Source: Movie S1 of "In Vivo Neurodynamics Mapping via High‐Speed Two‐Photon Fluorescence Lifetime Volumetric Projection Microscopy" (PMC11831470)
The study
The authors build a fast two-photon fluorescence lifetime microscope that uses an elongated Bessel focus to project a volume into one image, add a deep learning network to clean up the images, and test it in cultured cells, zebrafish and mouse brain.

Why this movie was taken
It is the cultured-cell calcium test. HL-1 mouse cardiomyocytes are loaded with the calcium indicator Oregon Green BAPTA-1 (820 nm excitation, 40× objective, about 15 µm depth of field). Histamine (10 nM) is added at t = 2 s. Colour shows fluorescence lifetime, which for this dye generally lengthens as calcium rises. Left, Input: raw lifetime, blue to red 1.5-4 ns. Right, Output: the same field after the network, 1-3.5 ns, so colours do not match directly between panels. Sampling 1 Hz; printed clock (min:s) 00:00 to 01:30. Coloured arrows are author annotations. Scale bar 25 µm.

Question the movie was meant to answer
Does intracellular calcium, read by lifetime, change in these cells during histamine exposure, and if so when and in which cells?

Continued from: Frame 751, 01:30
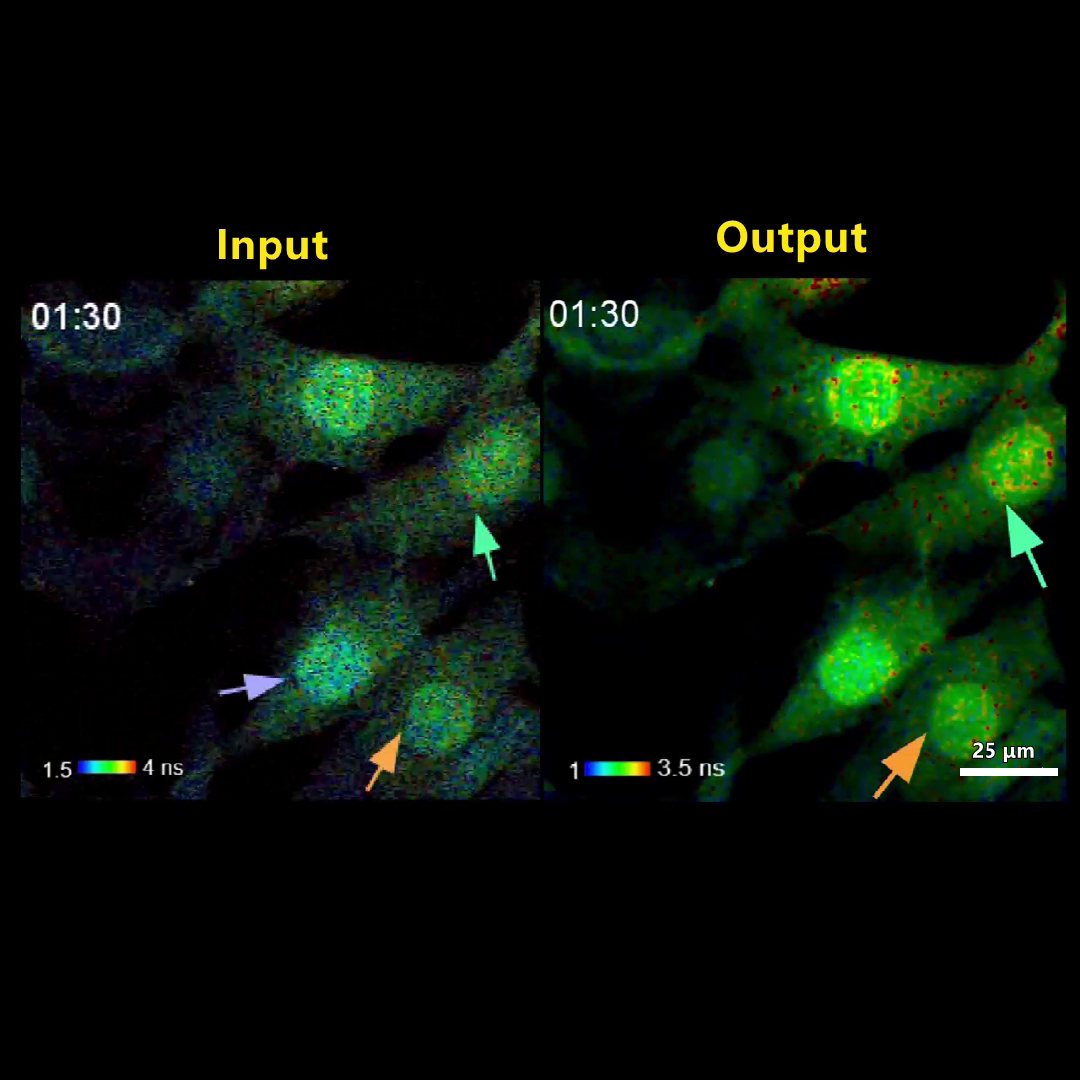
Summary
In other cells histamine raises calcium through H1 receptors and IP3-driven store release; SERCA and sodium–calcium exchange then remove it. Here lifetime lengthens cell by cell rather than together. The upper central cell leads, rising from about 2 s to a peak near 2.85 ns by 8 to 16 s, then losing a little under half its gain by about 33 s and holding there; both panels agree. The right-hand neighbour climbs from the first seconds, makes most of its gain by 20 to 30 s and creeps up to the end (about 2.25 to 2.75 ns). The faint left-hand cell creeps, then jumps at 18 s to 3.05 ns by 24 to 25 s, declines from about 31 s and levels off near 2.1 ns by 66 to 68 s. A patch at the left margin rises and falls with it. The lower pair climbs smoothly, from roughly 12 s, to about 2.6 ns on the right and 2.45 on the left. A strip at the top margin rises abruptly from about 85 s.

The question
Yes for whether, when and in which cells lifetime changes: it lengthens in all five well-seen cells, by about 0.4 to 1.3 ns, in both panels, at different times. The left-hand cell's return shows that the change reverses. The upper-left corner cell stays near 2.0 ns, so a lifetime drift common to the field is unlikely. The network output follows the raw data in direction but shrinks the changes in most cells.

The movie does not show that histamine caused these changes. Baseline lasts only about 2 s and the upper cell's rise coincides with the addition, HL-1 cells can be spontaneously active, and there is no vehicle or blocker control. The dose is also low: wild-type mouse atria generally show no contractile response to histamine (PMC8144513, PMC12125156), so functional receptors in these cells would need to be shown.

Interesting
First, two kinds of response appear. The left-hand cell, its margin partner and the top strip rise abruptly, while the right-hand cell and the lower pair climb slowly without recovery. The first could be regenerative store release, the second slow release or entry slightly exceeding removal. I am confident in the contrast, not the mechanism; calcium-free medium, an IP3 receptor blocker and a store-operated channel blocker would test it.

Second, the left-hand cell and the margin patch, about 45 µm apart, rise and fall nearly in step, yet lifetime drops steeply across the process between the right-hand cell and the lower pair. HL-1 clones are electrically coupled through gap junctions (PMC3938655), so coupling may be effective at some contacts only, or the two left regions may be one thin cell. Confidence is low; dye transfer and a gap-junction blocker would separate these.

Third, brightness is a poor guide. The upper cell lengthens by 0.4 ns with almost no brightening, the right-hand nucleus dims slightly after about 42 s as its lifetime creeps up, and the upper-left cell brightens at constant lifetime. Display scaling, bleaching, dye loss and autofluorescence could contribute. I am fairly confident; imaging without histamine, undyed cells and an ionomycin/EGTA calibration would help.

Starting lifetime does not predict response: the cell that started shortest gains most. Many cells and longer baselines are needed.

